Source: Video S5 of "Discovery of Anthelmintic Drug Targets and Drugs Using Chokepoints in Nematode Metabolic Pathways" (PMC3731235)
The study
The authors compare the metabolic enzymes of ten nematode species, pick enzymes that are the only route to or from a compound, choose existing drug-like compounds expected to act on them, and test these on living worms, including the free-living Caenorhabditis elegans and the blood-feeding sheep parasite Haemonchus contortus.

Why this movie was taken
It is the control for the H. contortus compound screen, to be set beside movies of larvae given test compounds. About 20 first-stage larvae were put in each microtitre well with 50 µl nematode medium and fecal slurry, and motility was scored once they had grown to third-stage larvae. Control wells in the screen received only the solvent DMSO; the caption says just "control", so this is presumed here. Single panel, ordinary light microscopy, no fluorescent marker; a round bright field on black. The age of the larvae when filmed, frame interval, playback speed and scale are not given.

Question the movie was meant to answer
How do H. contortus larvae behave and move in the well without a test compound?

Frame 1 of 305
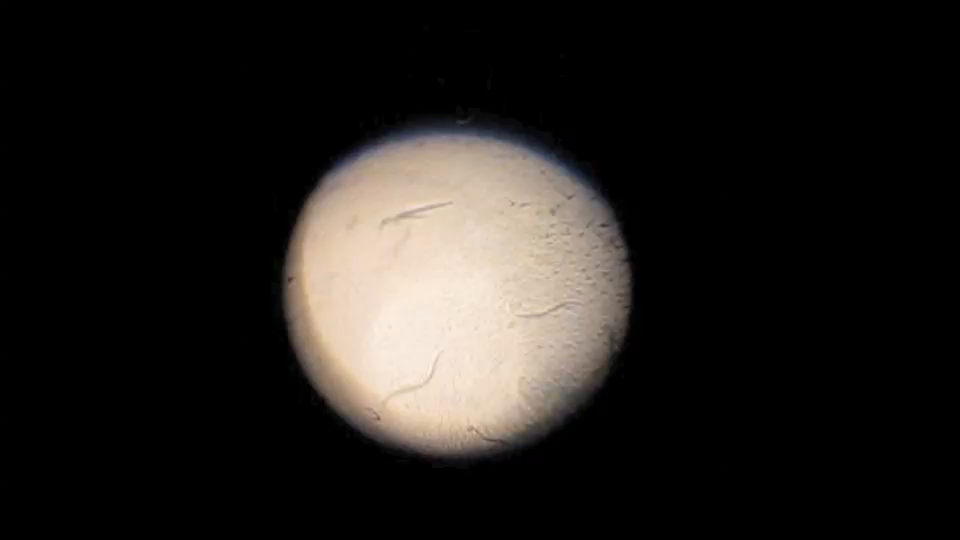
Slender *Haemonchus contortus* larvae share the well with fecal slurry, whose particles lie thickest around the larva on one side. Known biology: first- and second-stage larvae eat bacteria, while the infective third stage keeps the second-stage cuticle as a sheath [PMC2880303], stops feeding and lives on stored reserves. Nematodes move by bending. Dorsal and ventral muscles pull against a pressurised body cavity and elastic cuticle; in *C. elegans*, and probably here, acetylcholine-releasing motor neurons excite one side while GABA-releasing neurons relax the other.

Motility therefore reads out nerve, muscle and the energy metabolism that feeds them. The screened compounds are expected to block metabolic enzymes that have no bypass, so a hit could slow or stop larvae, or keep them from developing. This well, presumably given only DMSO, sets the normal level.

At least three larvae are clear. The larva beside the slurry and the one I call the third, next to a thin hooked mark near the lower edge, hold smooth, shallow S-curves, so opposite sides are bent at different points along the body. The one I call the open larva is straighter, with a dark hooked piece at one end; its doubled outline could be a fold, an overlapping larva or blur. The hooked mark and a bent thread farther along that edge recur in the paper's movies of compounds 1 and 7, so they probably lie in the optics and serve only as landmarks. A still posture cannot prove movement, and the larval stage cannot be read at this resolution.

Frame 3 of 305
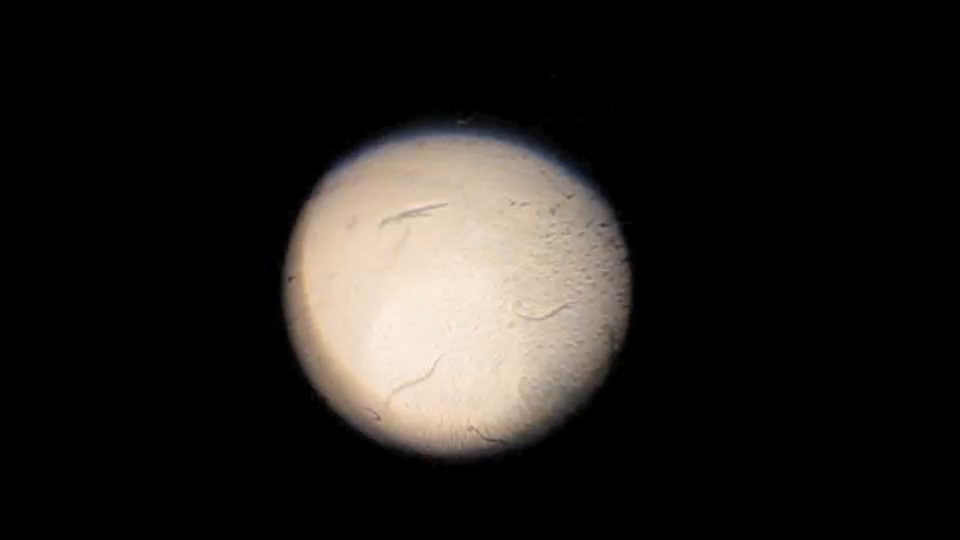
The larvae are actively bending, which answers the earlier doubt about still postures: neighbouring slurry particles stay in place while the bodies change shape, so currents or drift are unlikely. The larva beside the slurry deepens a single bend along its body. Its near-flat end curls up toward the concave side, and the hook at its other end is lost, probably as muscle on one side shortens while the opposite side lengthens.

The third larva does the reverse in one region, relaxing its sharper bend as its lower end, the one nearest the hooked mark, turns more steeply. Bends that grow in one place and fade in another fit a travelling undulation, but head and tail cannot be told apart, and two such steps do not fix its direction.

The open larva draws back its straight tip slightly while the dark piece at its other end stays put. Its doubled outline persists, making an overlapping larva or folded body likelier than blur.

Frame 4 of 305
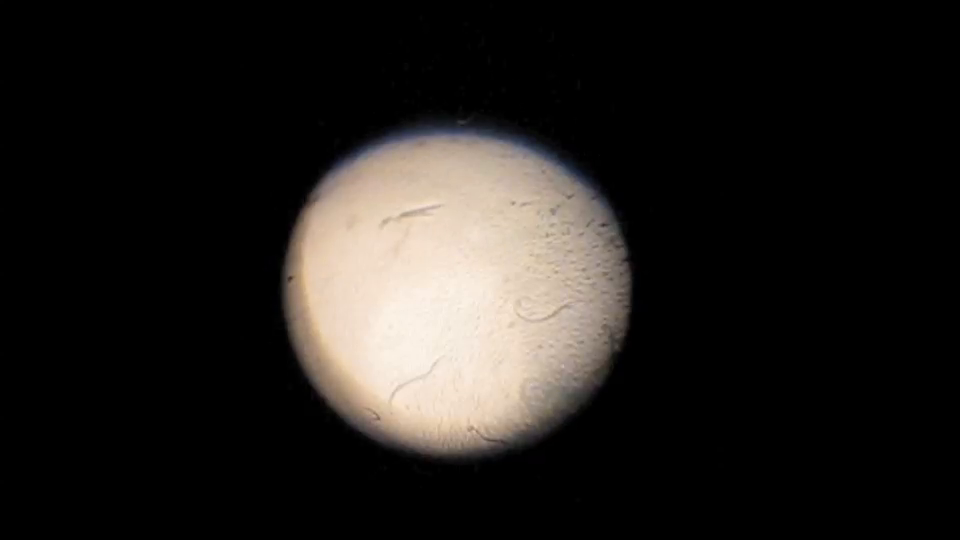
The larva beside the slurry now drives one end into a tight curl. The end away from the densest particles turns over on itself into an open hook, while the middle stays almost in place and the opposite end extends only slightly farther into the slurry. Such a lopsided bend needs strong shortening of muscle on the inner side near that end, with the outer side relaxed. In *C. elegans*, deep bends at the head begin turns, but this end cannot be identified as the head, and the larva has not yet changed course.

The third larva bends more gently: its lower end steepens and its upper tip levels out, with little net travel. This still fits undulation, though the interval is too short to follow a wave along the body.

The open larva's straight tip appears slightly shorter again, and its body begins to part from the dark piece, which holds still. That could be a small withdrawal or a tilt out of focus; image sharpness also jumps at this step, so its activity remains uncertain.

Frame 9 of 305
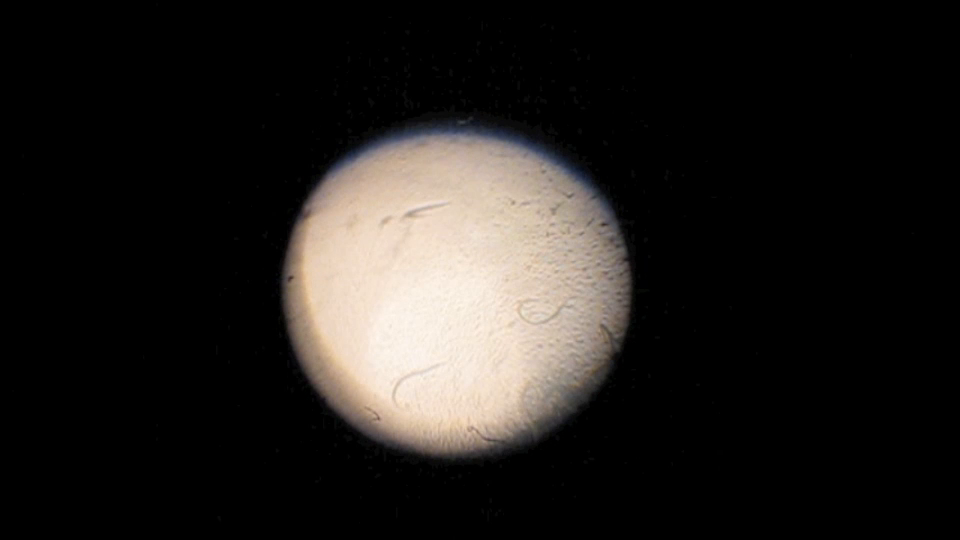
The larvae keep passing bends along their bodies. In the larva beside the slurry, the tight curl at one end opens into a rounder, deeper U reaching mid-body, while the end in the slurry turns up more steeply. This suggests that muscle contraction is spreading from the curled end. If the larva is moving forward, that end is probably the head, but it has travelled little.

The third larva changes from an S to a C: the old bend in its upper half fades toward the upper tip while its lower end, nearest the hooked mark, hooks inward. One bend is thus replacing another from the lower end upward, as when each stretch of muscle switches sides just after its neighbour.

The open larva's straight part shifts away from the dark piece at its supposed end, widening the gap. That piece is therefore probably a separate object, not the larva's own end. The change appears abruptly, perhaps exaggerated by video compression. A dark, curved form also emerges at the slurry's outer edge, possibly a fourth larva.

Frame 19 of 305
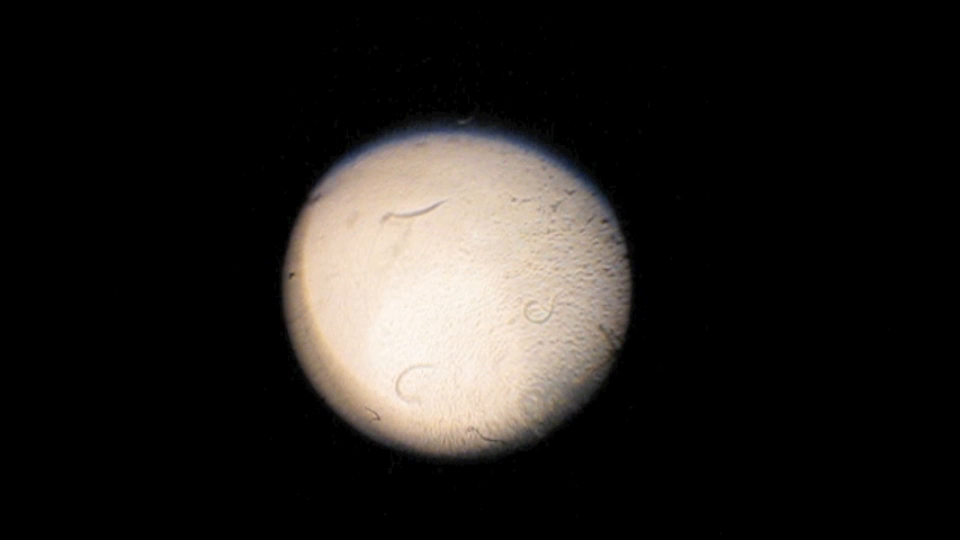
All three clear larvae keep bending. The larva beside the slurry closes its U into a nearly complete loop: the curled end turns inward until it meets or overlaps the body, while the slurry end draws in and points more steeply away. Shortening on one side now probably covers most of its length. Such coils resemble the deep reorienting turns of *C. elegans*, but no new course follows yet.

The third larva carries its C farther along the body. The bend was sharpest near its lower end; it now eases there while the middle holds its curve and the upper half curves the same way. The contraction is therefore travelling up the body rather than simply deepening in place, yet the larva hardly moves, probably because the fluid gives little grip.

The open larva is now clearly active. Its doubled outline resolves into one body, which swings from an arch through a shallow S to the opposite curve, as expected when contraction alternates between sides. The gap to the dark piece closes until they touch, so my reading of it as a separate object is weakened; it may be the larva's own end.

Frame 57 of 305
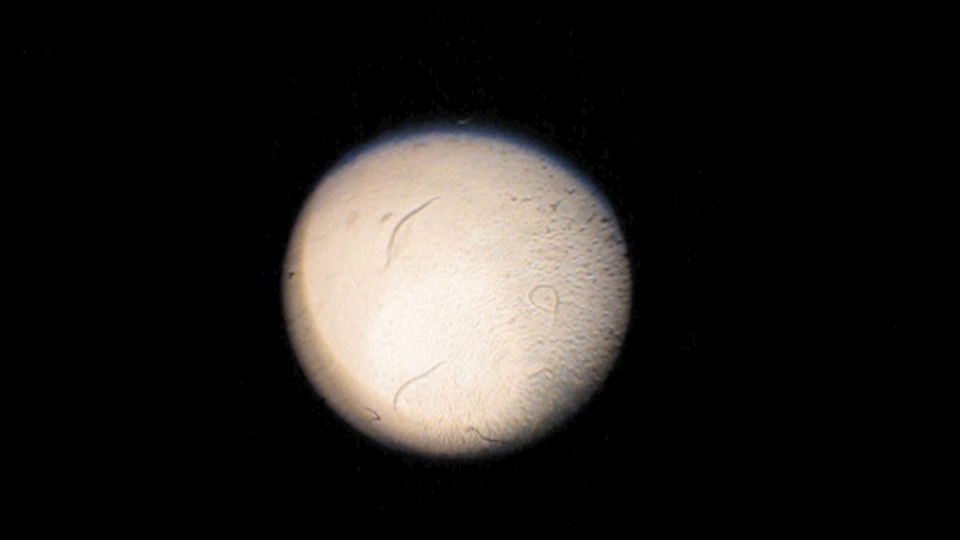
The larvae are thrashing in place: each swings its body to one side and then the other, so dorsal and ventral muscles both work and take turns. The third larva relaxes its C, straightens, curves to the opposite side, then passes through a shallow S to bend the first way again, nearly one full cycle. Each change starts at its lower end and runs up the body. *C. elegans* makes similar C-shaped bends in liquid, with waves passing from head to tail [PMC4277086]; here they bring little net travel.

The larva beside the slurry uncoils and then coils toward its other side. This weakens my comparison with a reorienting turn, since deep turns in *C. elegans* go through the ventral side [PMC5030097]; alternating deep bends fit better.

The open larva is faster: it arches, flips into a U, arches again and swings clear of the dark piece, which stays put, so that piece is a separate particle after all.

The dark form at the slurry's edge disappears and a bent one shows nearer the centre, probably a fourth moving larva, though not certainly the same one. At the field's opposite edge a dark band sweeps in about every 14 frames, probably another larva thrashing there.

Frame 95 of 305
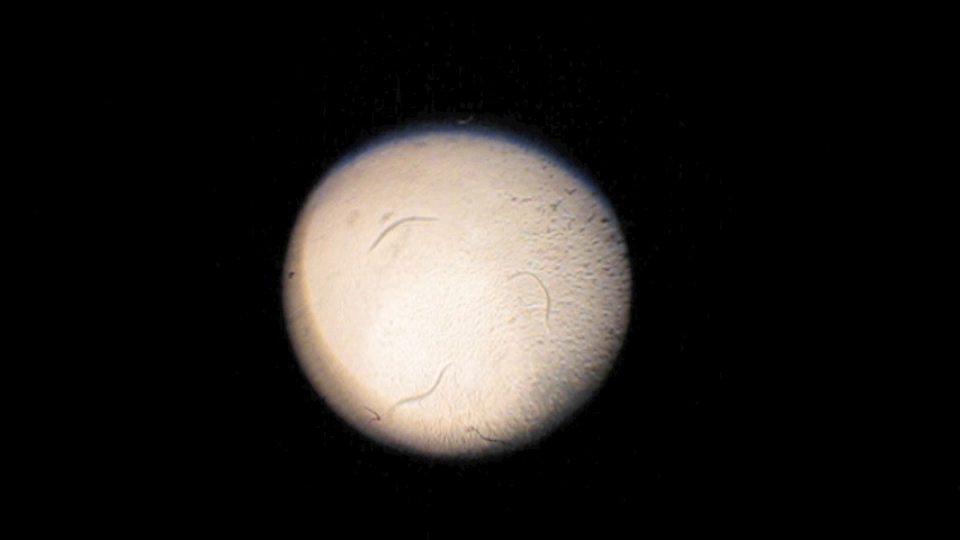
The larvae keep up rhythmic thrashing, each at its own pace, so the beat probably comes from each animal's own motor circuit rather than from fluid moving them together. The open larva is the most regular of the clear three: it arches, flips into a deep U to the other side, returns through an S to the same arch, then repeats all of this, making two cycles of about 19 frames, much like its pace just before. It stays beside the same particle, confirming that thrashing brings little travel.

The third larva is slower, passing from a deep C through nearly straight to the opposite hook and then an S; its cycle takes about 45 frames. The larva beside the slurry uncoils, swings its body sideways, loops again and reopens into an arch; deep coiling is thus recurrent and reversible, not a cramp.

The possible fourth larva fades from view. The dark band at the field's edge keeps returning about every 14 frames, a third rhythm that strengthens the case for another thrashing larva. Such repeated bending implies working nerve and muscle with a continuing ATP supply, as expected of a control.

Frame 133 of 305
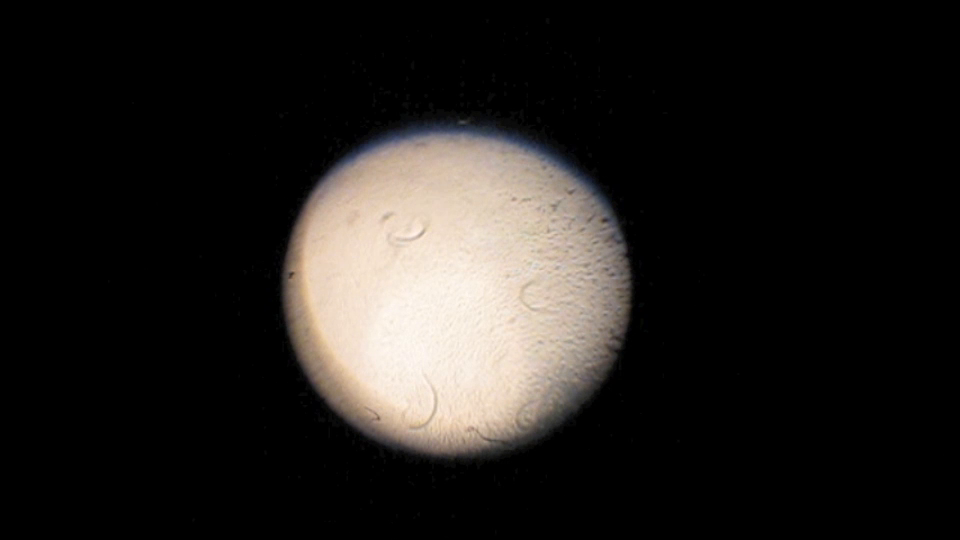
The larvae keep alternating bends to both sides, still at independent paces and in nearly the same places, so the motor drive shows no sign of flagging. The open larva is again the fastest of the clear three: it arches, reverses into an opposite curve, arches again, then reverses into a deep U. Its visible length shrinks during the second arch and recovers, probably because its ends tilt out of focus. Thrashing here is thus probably partly three-dimensional, and bend depth can be misjudged in this view.

The third larva makes one slower reversal, deepening a C, straightening, then bowing the other way as muscle on the opposite side takes over. The larva beside the slurry also swaps sides, straightening and then hooking one end tightly. It holds that hook while its slurry end curves oppositely, so the two ends can be driven differently.

Two more coiled forms come into view and change shape, one at the slurry's lower edge and one at the dim edge of the field beyond the slurry, probably other larvae. The dark band at the opposite edge still beats but weakens, probably as that larva leaves the field.

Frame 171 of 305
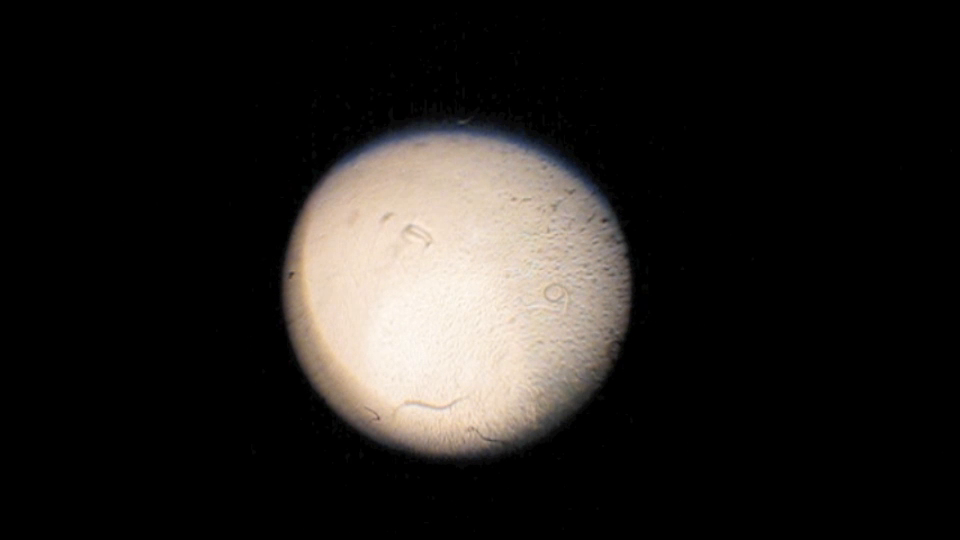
The larvae still thrash strongly, and the third larva now shows how contraction is held and then let go. It slowly winds its C into a closed, drop-shaped loop, then opens quickly into a shallow S within a shorter stretch. Sustained one-sided contraction followed by relaxation would explain this. Elastic recoil of the cuticle and shortening of the opposite muscles probably both help unbend it. Deep coiling is therefore not peculiar to the larva beside the slurry.

That larva straightens, bends to its other side into a hairpin, extends, and winds into a tight loop with one end free. The loop lies slightly farther into the slurry, too small a shift to call directed travel. The open larva straightens and refolds the same way, swings out to a new angle beside its particle, then shrinks to a short block less than half its extended length. It is probably coiled and seen nearly edge-on, so the plane in which it bends has turned toward the line of sight.

The coil at the slurry's lower edge unrolls into an arc, shifts and fades, probably leaving focus rather than stopping, which strengthens the case that it is a larva. The coil at the dim edge closes into a ring and stays faintly visible.

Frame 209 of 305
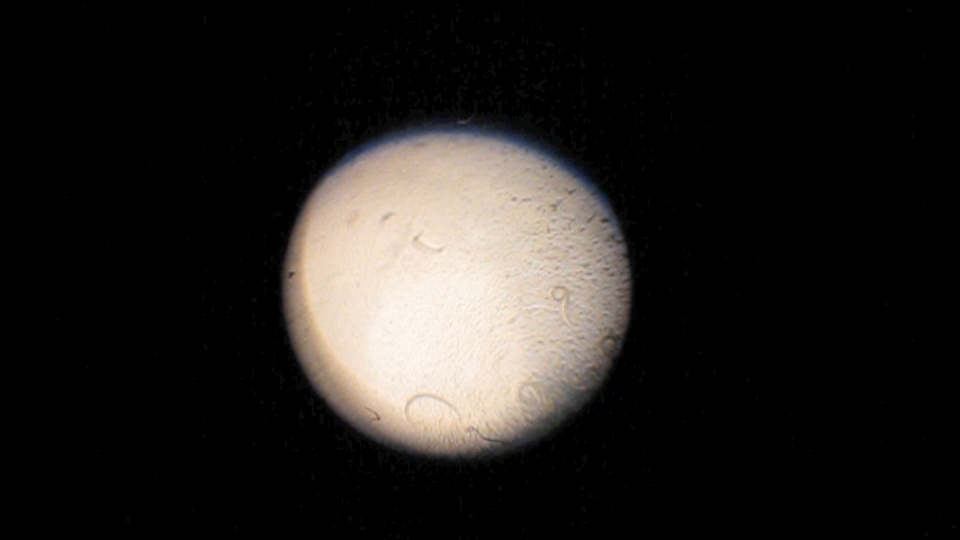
The larvae stay vigorous, and pace can change within one animal. The third larva, previously slow, now makes about one full cycle in roughly 30 frames, against about 45 before: its S becomes an arch, flips into a U on the other side, then returns to a deeper arch as opposing muscles take turns. Its beat is therefore adjustable, probably by its own motor circuit.

The open larva stays compact for some time, stretches out, shortens, stretches again and collapses to a short, curved profile. Its bends now lie largely in depth, so its length rather than its curve shows the beat, and cycles cannot be counted reliably.

The larva beside the slurry keeps one end tightly looped while its free end sweeps beneath the loop and back out, strengthening the idea that its two ends can be driven separately. Sustained contraction probably holds the loop.

A coiled form emerges again at the slurry's lower edge, within a body length of where the earlier coil faded, so it is probably the same larva rising back into focus. The coil at the dim edge sharpens and shifts inward, having stayed faintly visible throughout.

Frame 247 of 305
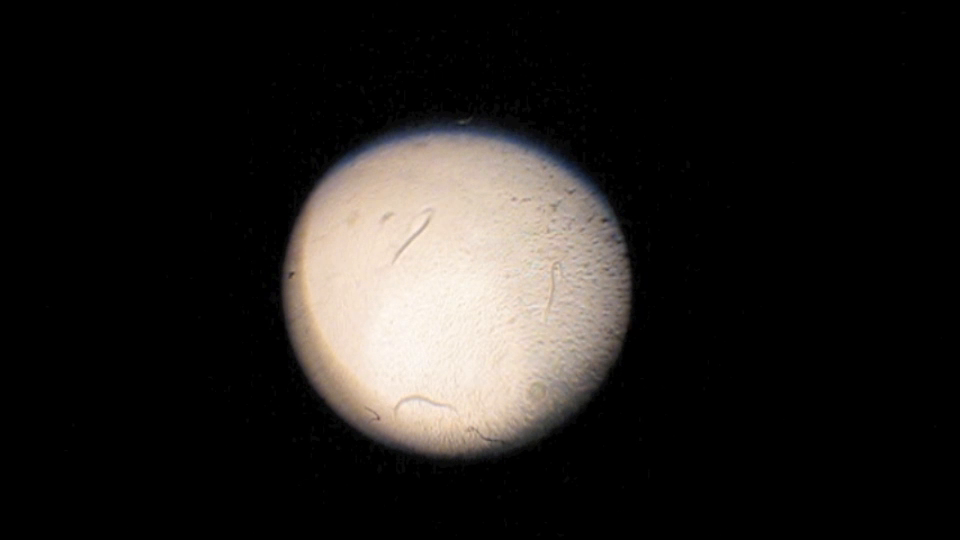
The third larva now gives the clearest evidence that its reversals travel as a wave. From its arch, the end nearest the stationary hook straightens first and bends the other way while the rest is still arched or straight. That bend deepens into a U, then the same end leads the return to an arch as the far end lags. Motor drive probably passes from that end, which may be the head if the larva is swimming forward, but there is little net travel.

The larva beside the slurry tightens its loop into a ring, springs open quickly, then stays extended with one end hooked, a hold-and-release pattern like the third larva's earlier coil. The open larva's short profile unfolds through an S, folds into a hairpin and lengthens again, supporting tilt or folding as the cause of its apparent shortening.

The coil at the slurry's lower edge closes into a rounder ring and changes little afterwards; it may be holding that posture or leaving focus. The dim-edge coil slides along the edge of the field and fades from view.

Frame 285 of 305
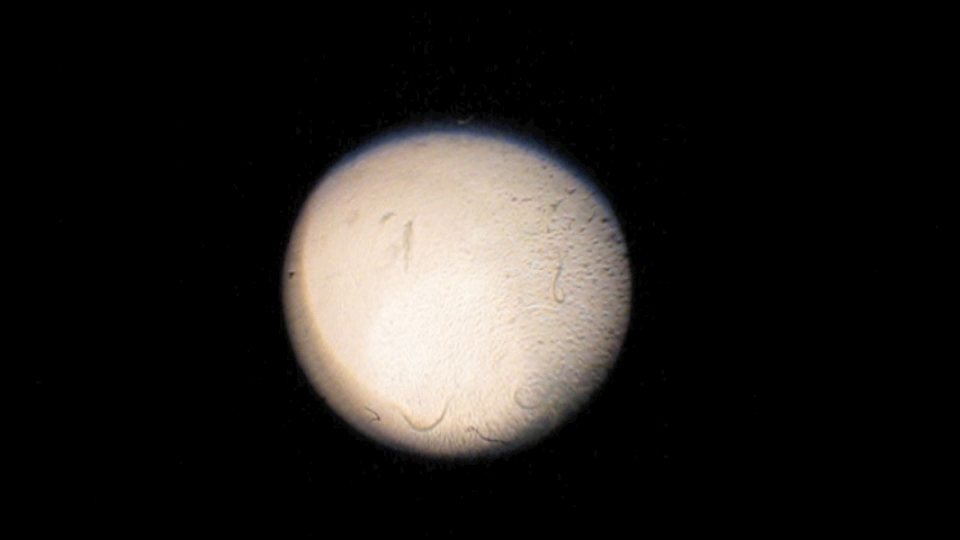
The larvae are still alternating contraction between their two sides, with no sign of tiring. The third larva goes from an arch through nearly straight into a U, about half a cycle, as opposing muscles take over. The end beside the stationary hook leads again: it uncurls and points away while the middle and far half still hold the arch. The far half then straightens almost together with the middle, and the hook-side end is the first to curl the new way. This agrees with the order in the last two reversals and supports a wave that starts at the hook-side end, which may be the head if the larva is swimming forward.

The larva beside the slurry winds into a small closed loop, holds it briefly, then releases through an S and hooks its other end. Strong bending is therefore not confined to one end. The open larva shrinks to a short, dense profile, then lengthens at a new angle, probably folding or tilting in depth.

The coil at the slurry's lower edge blurs, then returns as a larger, more open ring, slightly displaced. It had probably left focus, and the change of shape argues against a locked posture.

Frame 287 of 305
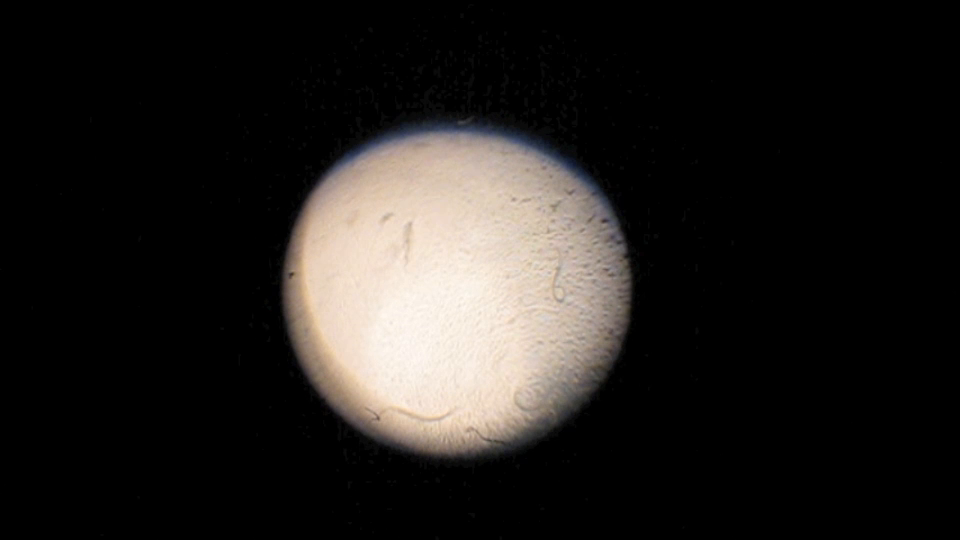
The third larva starts its next reversal from the end beside the stationary hook. That end bends over first, while the far end is still raised in the old U; the U then flattens and the far end lowers, leaving a shallow S. Muscles on opposite sides must now be active at different points along the body. These closely spaced views show the order step by step and repeat that of its earlier reversals, so a wave starting at the hook-side end is its usual pattern here. Whether that end is the head remains a guess, since a nematode can also send waves from tail to head.

The larva beside the slurry closes its lower hook into a small loop while the rest of its body barely changes, so strong one-sided contraction can be confined to one end. The open larva looks slightly shorter, perhaps from tilt, and the ring at the slurry's lower edge hardly changes, which over so brief an interval does not indicate lost motility.

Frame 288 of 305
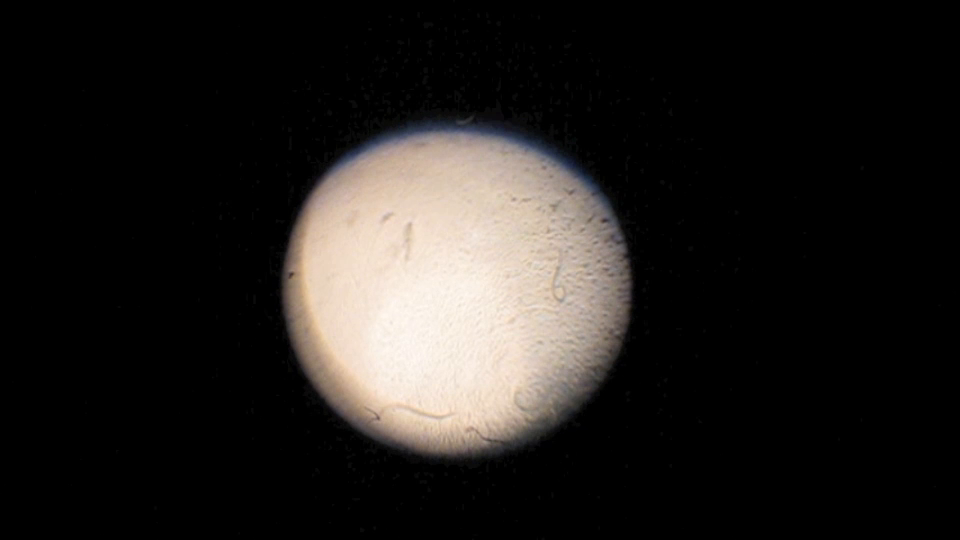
The third larva carries its new bend farther along the body, from the end beside the stationary hook toward the far end. The hook-side arch broadens, the remaining trough of the old U becomes shallower and shifts toward the far end, and the far tip drops. If the body were simply stiffening or relaxing everywhere, the trough should flatten where it lay. Its shift instead suggests that each stretch of muscle switches sides just after its neighbour. In *C. elegans*, local motor circuits and sensing of neighbouring bends help pass such waves along, and probably do so here. This continues the order seen in the last beat, but still does not identify the head.

The larva beside the slurry keeps its small end loop closed while the rest of its body changes little, consistent with a brief, local hold of contraction. The open larva and the ring at the slurry's lower edge show no clear change over this very short step.

